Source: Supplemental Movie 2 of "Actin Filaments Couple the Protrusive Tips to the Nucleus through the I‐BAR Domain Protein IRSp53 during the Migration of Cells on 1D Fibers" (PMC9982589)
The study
The authors knock out IRSp53, an I-BAR domain protein that links the plasma membrane to actin, in human U251 glioblastoma cells by CRISPR/Cas9. They compare these cells with wild type on suspended fibers 135 or 500 nm in diameter and on flat 2D surfaces.

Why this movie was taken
It belongs to the cell-spreading assay, in which cells are followed from a rounded state after seeding. No fibers are visible and the text cites Movies 1 and 2 together for spreading, so this is taken to be the flat 2D condition; the caption does not say so. Top panel: wild type (WT). Bottom panel: IRSp53 knockout (IRSp53 KO). Phase images, with no fluorescent marker. The methods give 3 min between frames for spreading; the printed clock runs from 0000 to 01:33, read here as hours:minutes. Scale bars 20 µm.

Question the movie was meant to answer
How do the outline and area of cells with and without IRSp53 change over time on a flat surface, and do the two differ?

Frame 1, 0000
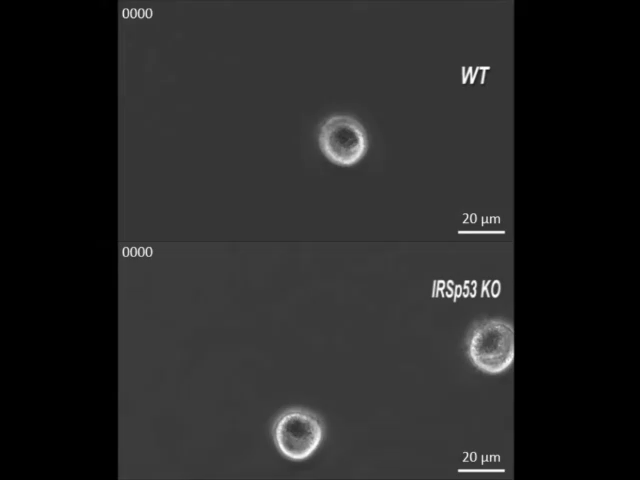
These are human glioblastoma cells just after seeding, still close to the ball shape a cell takes when cortical tension, from actin and myosin under the membrane, is not opposed by adhesion. To spread, such a cell normally binds the surface through integrins, polymerises branched actin against the membrane through Rac and Arp2/3 to push out a thin lamella, and draws on membrane stored in folds as its contact area grows. In other work, IRSp53 binds curved membrane through its I-BAR domain and links Rac and Cdc42 to actin regulators such as WAVE, Mena and VASP, so it could help start protrusions or keep membrane and cortex coupled. The experiment asks whether spreading slows or changes shape without it.

The wild-type cell and the fully visible knockout cell start out alike: each is round, about 20 µm across, with the strong phase halo of a tall, barely flattened body. A second knockout cell, cut off by the field edge, is also round. The faint fringe around the knockout cells could be a first thin skirt of lamella or just halo. No cell has a clear protrusion or polarity, so losing IRSp53 has no obvious effect on the rounded state, though this is only one wild-type cell.

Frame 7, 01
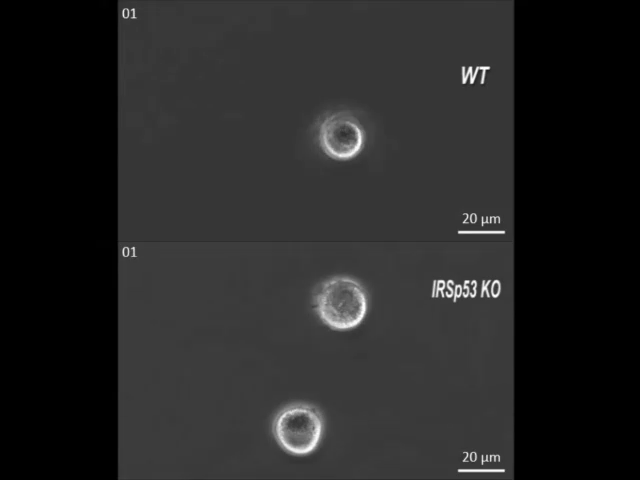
Neither genotype has clearly begun to spread, and one knockout cell is probably not yet anchored. A round knockout cell now sits about 65 µm from where the cut-off one lay. If it is the same cell, it moved that far in a single recorded step, far too fast for crawling, so fluid probably carried it before integrin bonds could hold; a different cell drifting in is also possible. Its ragged margin on one side could be small blebs or the first ruffles. The other knockout cell stays almost in place and keeps its shape, which fits weak early attachment.

The wild-type cell's bright body narrows slightly, from about 20 to 18 µm, while a faint, uneven fringe shows along one side. This could be a first thin lamella, pushed out by actin as the body rounds above it, but a focus shift would look similar. The drifting cell says nothing specific about IRSp53, since newly seeded cells of any genotype can be loose.

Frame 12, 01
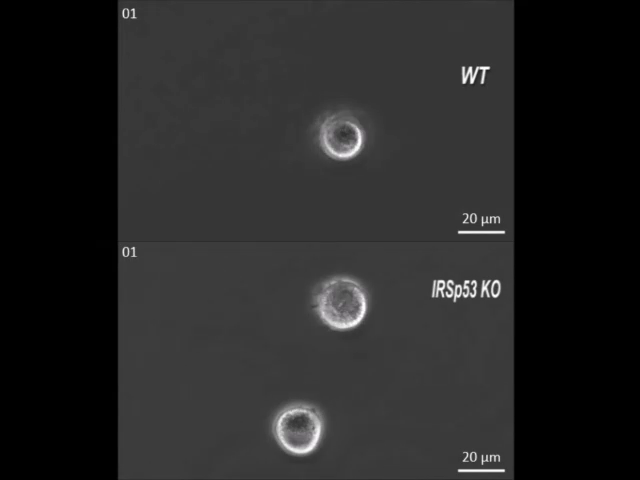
No biological change can be read here: the printed clock still shows 01, and all three cells keep the same outline, halo and fine internal texture. Granules and membrane folds in a live, rounded cell normally shift within minutes, so this is probably one recorded time point held on screen rather than cells pausing. The stillness therefore doesn't show that spreading has stalled in either genotype, or that the knockout cell that appeared at the last step has now anchored.

The wild-type cell's faint one-sided fringe and the ragged margin of that knockout cell persist unchanged, but a repeated image can't help separate early actin-driven lamella or blebs from a focus effect. Both genotypes remain tall and rounded, with no difference yet that could be assigned to IRSp53.

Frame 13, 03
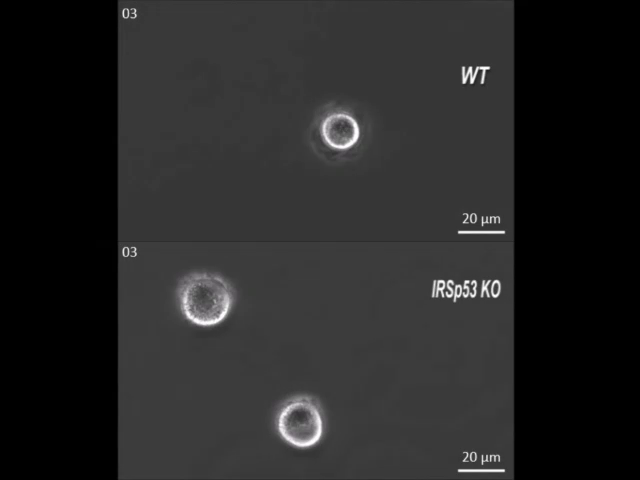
The wild-type cell has now probably begun to spread evenly in all directions. A faint, folded skirt about 26 µm across encircles its bright body, which has narrowed from roughly 18 to 16 µm. This strengthens the earlier lamella reading, since a focus shift alone would not easily produce a wider margin with structure in it. Branched actin is probably pushing membrane outward over new integrin contacts while the body stays tall, with spare surface folds supplying membrane.

The knockout cells have no comparable full skirt. One round cell now lies about 58 µm from where the ragged one was; if it is the same cell, a second jump this large favours drifting without firm adhesion. Its rough fringe, and a smaller one on the other knockout cell, sit on one side only, so they could be ruffles, blebs or tilt. The lag fits a role for IRSp53 in starting protrusion, but differences in landing time could equally explain it.

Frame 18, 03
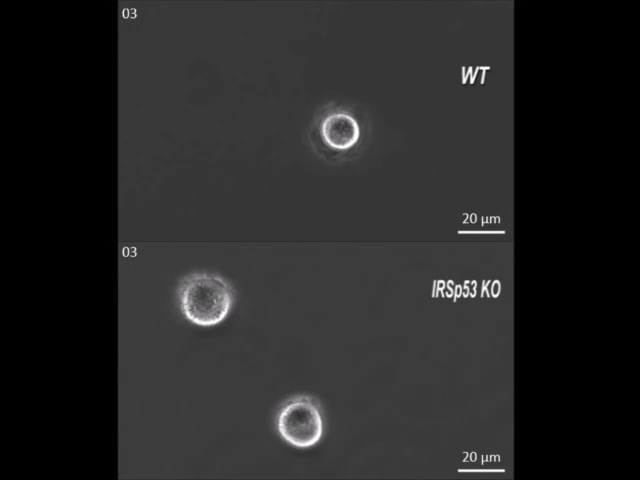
The cells show no biological change here: the clock still reads 03, and the wild-type skirt, the knockout fringes and even the fine grain inside each body are identical. This is again probably one recorded time point held on screen, because an actin-driven lamella and the granules of a live cell would normally shift over the 2 minutes between clock steps. The stillness therefore doesn't mean that the wild-type lamella has stopped advancing, or that the knockout cell that seemed to drift has now anchored.

The comparison stays where it was, with a thin margin all around the wild-type cell and only one-sided, rough fringes on the two knockout cells. Whether those fringes are ruffles, blebs or tilt, and whether the lag comes from losing IRSp53 or from later landing, can't be judged until the next recorded time point.

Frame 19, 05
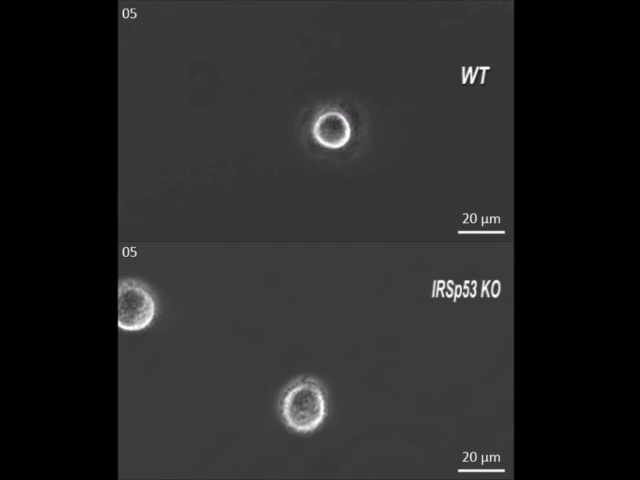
The wild-type cell keeps spreading while its body stays tall, so actin is probably still pushing the lamella over new adhesions faster than the cell flattens. Its faint skirt widens from about 26 to 29 µm, mostly on one side, and its body shifts about 4 µm the same way but stays 16 µm across. A pale edge makes this small gain uncertain.

The more stable knockout cell now shows active surface remodelling: its fringe extends from one side partway down the flanks, with dark, irregular folds. That favours ruffles or small blebs over tilt alone, so protrusion can probably start without IRSp53, though no thin, full skirt has formed. This cell also moves about 7 µm, fast for crawling, suggesting sliding or rolling on weak contacts. The other knockout cell, if the same one, jumps about 32 µm to the field edge, still round and probably unattached. Looser anchorage could therefore explain the lag as well as losing IRSp53.

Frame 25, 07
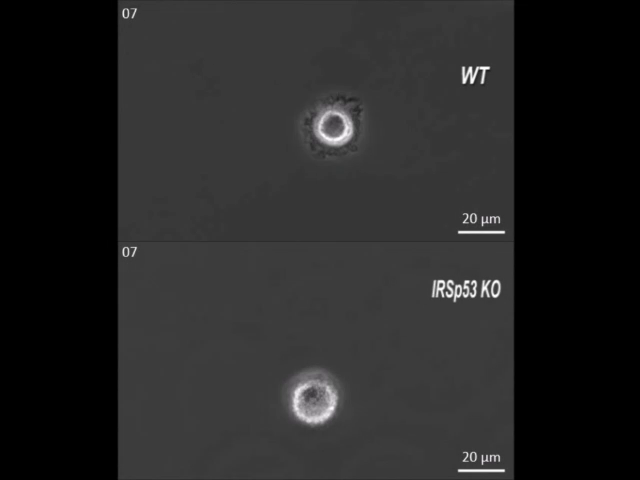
The wild-type cell is now firmly in the spreading phase, with a lamella that is probably ruffling at its rim. The faint skirt has become a dark, ragged fringe all around the body, as expected if actin is building small lobes and folds, though a focus change could add contrast. The clearer margin spans only about 26–27 µm, so the earlier widening to 29 µm was probably not real growth. The body stays about 16 µm across and halo-bright, so it remains tall.

The remaining knockout cell has not kept its surface folds. It is rounder, with a smooth, pale fringe on one side and no full skirt. Its ruffles or blebs may have retracted, or the cell may have rolled: it moved another 5 µm or so, which again suggests weak anchorage. The other knockout cell has left the field, supporting drift without attachment. The gap fits a role for IRSp53 in stabilising early protrusions, but poor attachment or later landing would explain it too.

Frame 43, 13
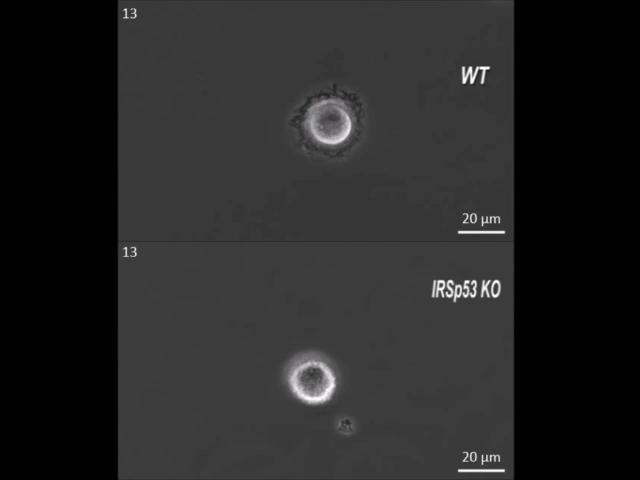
The wild-type cell now starts to flatten as well as extend its margin. Its ragged skirt widens from about 26 to 31–32 µm, with most of the gain by clock 11, while its body broadens from roughly 17 to 19 µm and its halo dims, as expected when a rounded body loses height. The margin keeps changing shape, with small lobes and short spikes all around. Actin polymerisation is probably still driving it outward, with new adhesions letting the body settle, although a focus change could add to the dimming.

The knockout cell stays about 19 µm wide and halo-bright, with only a smooth, pale cap on one side, so it has not detectably spread. Its beaded rim becomes smoother, consistent with fewer small blebs or folds. It shifts about 8 µm, mostly in the last step, while a small nearby particle of unknown origin also drifts. Weak anchorage therefore still competes with IRSp53 loss as the reason for the lag.

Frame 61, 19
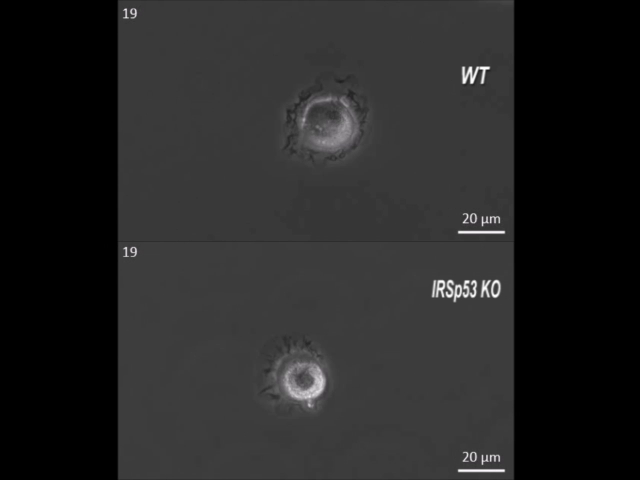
The knockout cell has now begun to spread, so losing IRSp53 delays this cell at most and does not block its first protrusions. It stays round and halo-bright until clock 15. By 17 a few dark folds appear at one side, and by 19 they fan out radially in a lopsided skirt that brings the cell to about 31–33 µm across. Actin is probably pushing out the skirt faster than the body settles, since the bright body stays tall at about 18 µm. The body moves about 5 µm toward the wider side, perhaps pulled by new adhesions there, though sliding remains possible. The drifting particle reaches the cell margin and stays there, consistent with sticking.

The wild-type cell flattens further and steadily: its body broadens from about 19 to 24 µm and its halo loses roughly 40% of its brightness between 13 and 19, while the skirt reaches 36–38 µm. The knockout's width now matches the wild type's at clock 13, roughly 6 minutes behind, a lag that later anchoring could explain.

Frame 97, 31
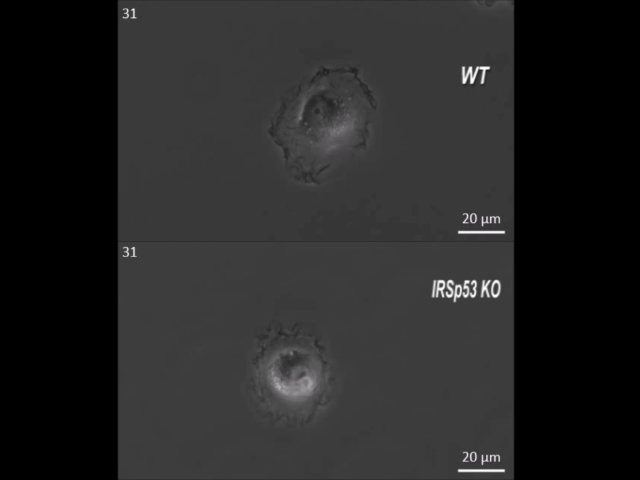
The wild-type cell has passed from round spreading to an uneven, angular shape, which suggests that actin protrusion and adhesion now differ around its edge. Growth is even until about clock 25. One side extends a lobe at 27, the margin beside it fills out by 29, and by 31 the cell spans about 46 by 51 µm. The dark rim fades beside the lobe at 31, but the glow outside that margin stays in place, so the edge has probably thinned there rather than retracted. Its halo is largely gone and a nucleolus-like spot shows in the thin body.

The knockout cell closes its skirt early: folds reach the bare side by 21 and surround the body by 23, so it can spread in all directions without IRSp53. It grows more slowly after that, to about 35 by 45 µm, and stays rounded and spiky. Its halo dims by 25 but partly returns, perhaps because the cortex contracts or focus shifts. The stuck particle moves about 8 µm inward, mostly by 25, and then shows as a bright ring about 5 µm wide over the body. Rearward actin flow probably carried it, or the margin simply outpaced it. The knockout's size matches the wild type's near clock 23, so a delayed start could still explain most of the difference.

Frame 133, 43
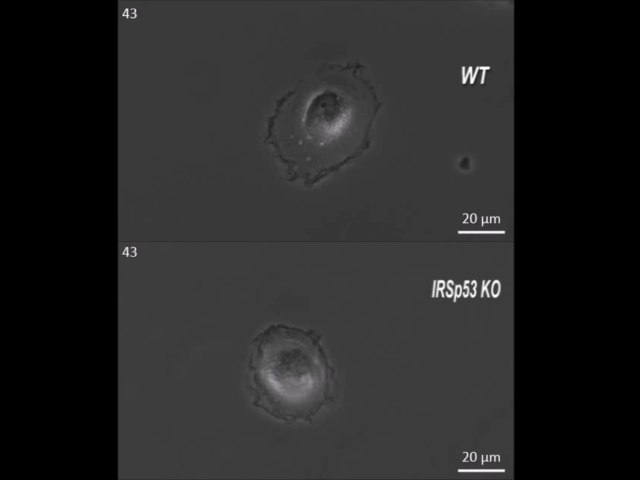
The knockout cell has nearly stopped gaining area and is instead settling into the footprint it already holds. Its margin stays about 36 by 43 µm, while the bright body broadens from roughly 20 to 28 µm and its halo softens, mostly after clock 35, as expected if the tall centre sinks into the skirt. The loose, spiky folds become a more continuous rim with short points, perhaps because new adhesions steady the edge.

The wild-type cell regains a dark rim beside its lobe by 33, then grows slowly to about 49 by 52 µm. Its body stops flattening: the halo is faintest at 33–35, then nearly doubles by 43 as the nucleus-containing body narrows. The centre has probably thickened again as cytoplasm or contractile cortex draws in around the nucleus, though a focus change could add to this. A broad, flat lamella now surrounds that body, with granules, probably vesicles, spread into it from about 39. Its rim fades along one stretch by 43, which could mean local thinning or retraction.

The knockout still matches the wild type's size near clock 23, so its lag has grown to about 20 minutes. That weakens my delayed-start explanation and fits IRSp53 helping to sustain edge advance, though this compares only one cell of each genotype.

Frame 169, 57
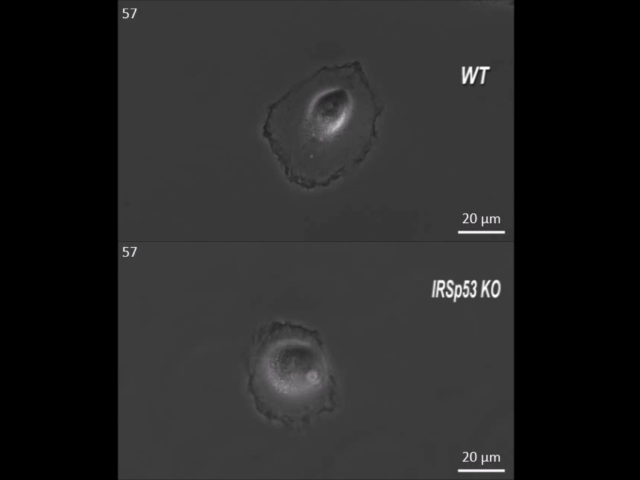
Both cells have moved from fast spreading to slow edge remodelling, and the knockout keeps the smaller footprint. The wild-type cell grows only slightly, to about 50 by 54 µm. Its rim gaps shift position between 43 and 49 and close by 51, so the fading I noted was local and brief. From 53 its edge straightens between corners, probably because contractile actin pulls between stronger adhesions. Its body halo keeps brightening until about 53, when it is roughly twice as bright as at 35, consistent with the same tension thickening the centre. Most granules scattered in the lamella disappear or gather near the nucleus-containing body, perhaps by inward transport or actin flow.

The knockout cell creeps outward again, to about 38 by 45 µm. A loop-like protrusion, a ruffle or bleb, rises at 45 and is gone by 51, so its edge is active but gains little lasting ground. Its body stays broad and its halo fades only slightly, so its height probably changes little. The ring over its body sharpens by 49, about 6 µm wide. It can be followed back, step by step, to the particle that stuck at 17–19, so it is probably that particle, still on the surface or enclosed in a vesicle. The size gap still fits IRSp53 supporting spreading, in one cell per genotype.

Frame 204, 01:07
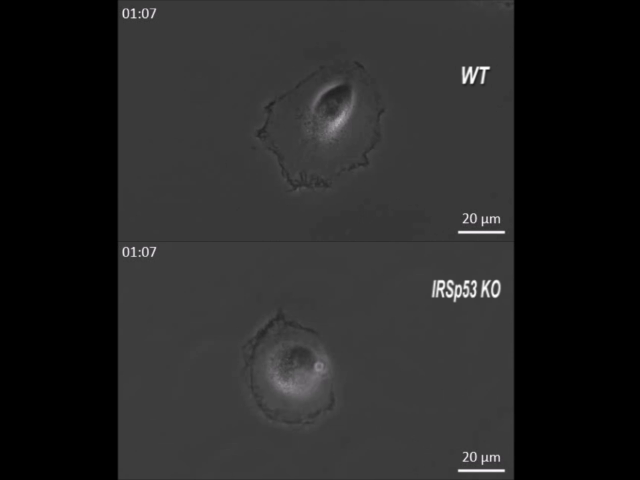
The wild-type cell is reshaping more than spreading: its edge now stretches between corners, as if contractile actin pulls on stronger adhesions while protrusion continues elsewhere. One corner sharpens by 01:01 and advances about 3 µm, taking the cell to roughly 54 by 55 µm. By 01:07 the formerly smooth opposite flank is notched and ragged, probably from local retraction, and a comb of short ribs, perhaps microspikes or small folds, lines a nearby stretch. Its body becomes more lens-shaped, perhaps under the same tension, but the cell has no clear front or rear yet.

The knockout cell also remodels its edge. Short spikes on one side are most prominent at 01:03, then give way to a single pointed projection by 01:07, so fine protrusions can form without IRSp53, and the wild type makes fine edge structures too. Its opposite margin smooths, but its body halo hardly changes, so there is no clear further flattening. Apart from the point, it gains little, at about 39 by 46 µm, so the size gap persists. The ring shrinks slightly and moves about 5 µm toward the margin, so if it is the stuck particle, simple inward actin flow no longer carries it.

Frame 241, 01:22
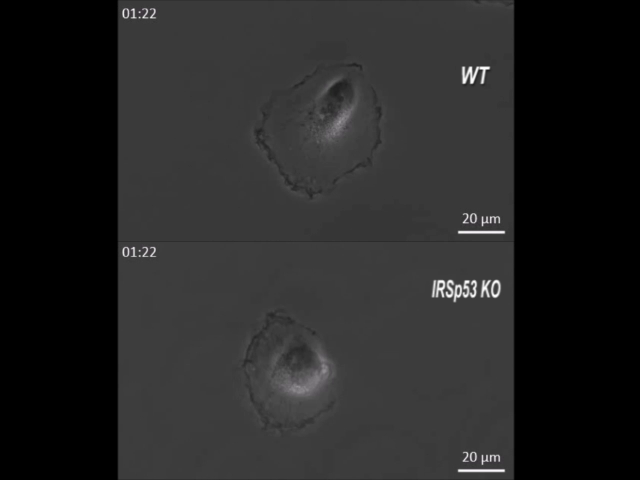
The knockout cell is becoming asymmetric: its lamella extends on one side while its body lies close to the opposite edge, next to the ring. Spikes crowd the lamella-side flank by 01:11, shrink to a hooked fold by 01:16 and largely give way to a smoother, angular rim by 01:18, so fine protrusions form without IRSp53 but most don't last. The pointed corner blunts and the far margin advances about 2–3 µm, bringing the cell to roughly 40 by 52 µm, corner included. The ring, probably the stuck particle, shifts about 3 µm outward and becomes an irregular bump at the edge.

The wild-type cell's comb of ribs is gone by 01:09, so short-lived edge structures are not special to the knockout. It repairs its ragged flank by 01:09–01:15, so that retraction was local, and reaches about 54 by 58 µm. Its body narrows and its halo dims, while dark granules reappear beside it, probably vesicles in thinning cytoplasm.

The knockout is still slightly smaller than the wild type was at clock 31, which a short landing delay cannot easily explain, though cell-to-cell variation could.

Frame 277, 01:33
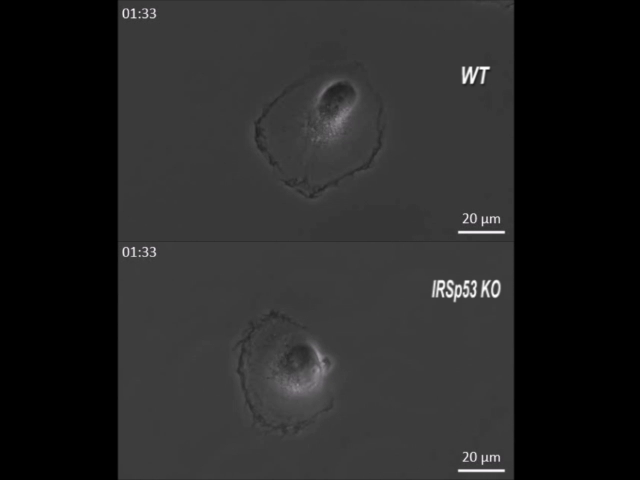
Both cells end the movie on a slow-spreading plateau, still turning over their edges. The wild-type cell gains almost nothing, at about 55 by 57 µm. A second comb of short ribs shows at 01:31, and its ragged rim resolves by 01:33 into smoother, gently curved stretches meeting at a corner, consistent with contractile actin bridging adhesions. Its lens-shaped body shortens into a sharply outlined oval around the nucleus, so the tension I suggested was stretching it may have eased there. It has no clear front.

The knockout cell roughens its lamella edge with short spikes by 01:26, then largely smooths it by 01:30, leaving a net advance of only about 2 µm, to roughly 41 by 53 µm. Its nucleus and granules become clearer, but its halo shows no steady dimming, so they may be settling in the cytoplasm without the centre losing much height. The bump persists beside it and ends as a dark, irregular clump, much like the particle before it stuck, which favours a particle on the surface.

The knockout covers roughly 70% of the wild-type area, a share it had already reached by about 43. IRSp53 loss therefore did not stop protrusion here; it coincided with slower early spreading and a smaller final area, in one cell per genotype.

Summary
Spreading turns a rounded cell into a flat one. Actin probably pushes membrane outward, adhesions hold the new ground, and the tall centre sinks later. The wild-type cell starts by clock 03 with a faint skirt around a bright, tall body. By 13 the skirt is ragged and 31–32 µm across. The body's halo falls to about half by 19 and is faintest near 35, then doubles by 53, probably as the centre thickens again. The cell becomes angular by 31, at about 46 by 51 µm, then gains slowly.

The followed knockout cell shifts position while round, suggesting weak anchorage, and a second one leaves the field by 07. The remaining cell starts a one-sided skirt at 17 and closes it by 23. Its advance slows early, reaching only about 36 by 43 µm at 43 as its body flattens, and resumes slowly afterward. From about 53, edge remodelling dominates in the wild type, whose straight or curved stretches between corners suggest contractile actin. Both cells end on a slow plateau, the knockout with an off-centre body.

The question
Partly. Both cells begin round and about 20 µm wide (clock 0000), but at 13 only the wild type has a full skirt. By 57 they measure about 50 by 54 and 38 by 45 µm, and by 01:33 about 55 by 57 and 41 by 53 µm. The knockout covers roughly 70% of the wild-type area from about 43 to the end, so the gap opens early and does not widen later. The wild type ends broad and angular; the knockout is smaller and lopsided. Late anchoring could explain the delayed start, but less easily the pause from 31 to 43. The knockout also started one-sided, and in other cell types uneven spreading is slower than round spreading even without a mutation [PMC6310885]. With one followed cell per genotype and pale edges, the movie shows a difference but can't establish that IRSp53 loss caused it.

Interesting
1. The knockout cell forms short spikes, prominent at 01:03 and 01:11, but most soon vanish. The wild type also forms combs of short ribs, at 01:07 and 01:31, each gone one step later, so brief lifetimes are not clearly a knockout trait. IRTKS and the formin FMNL2 cooperate to build filopodia in human melanoma cells [PMC9579038] and may build the knockout's spikes. I am confident of the spikes, not the mechanism. Image membrane and actin at second intervals, measure spike lifetimes in both genotypes, then re-express IRSp53 or deplete IRTKS.

2. The followed knockout cell moves about 15 µm while round by 07, against about 7 µm for the wild type, and keeps moving several micrometres before its skirt forms. IRSp53 may aid early adhesion, but fluid flow is equally plausible. Confidence is low. Wash both genotypes at set times after seeding, and image integrin and paxillin at the cell base.

3. A particle sticks to the knockout margin by 17–19, moves inward by 25 and can then be followed as a ring over the body until it returns to the edge as a bump by 01:22. I am fairly confident it is one object, but not whether it stayed on the surface or was taken up. Its final clumped look favours the surface. Fluorescent beads with a membrane dye would show whether particles are internalised, and whether genotype matters.

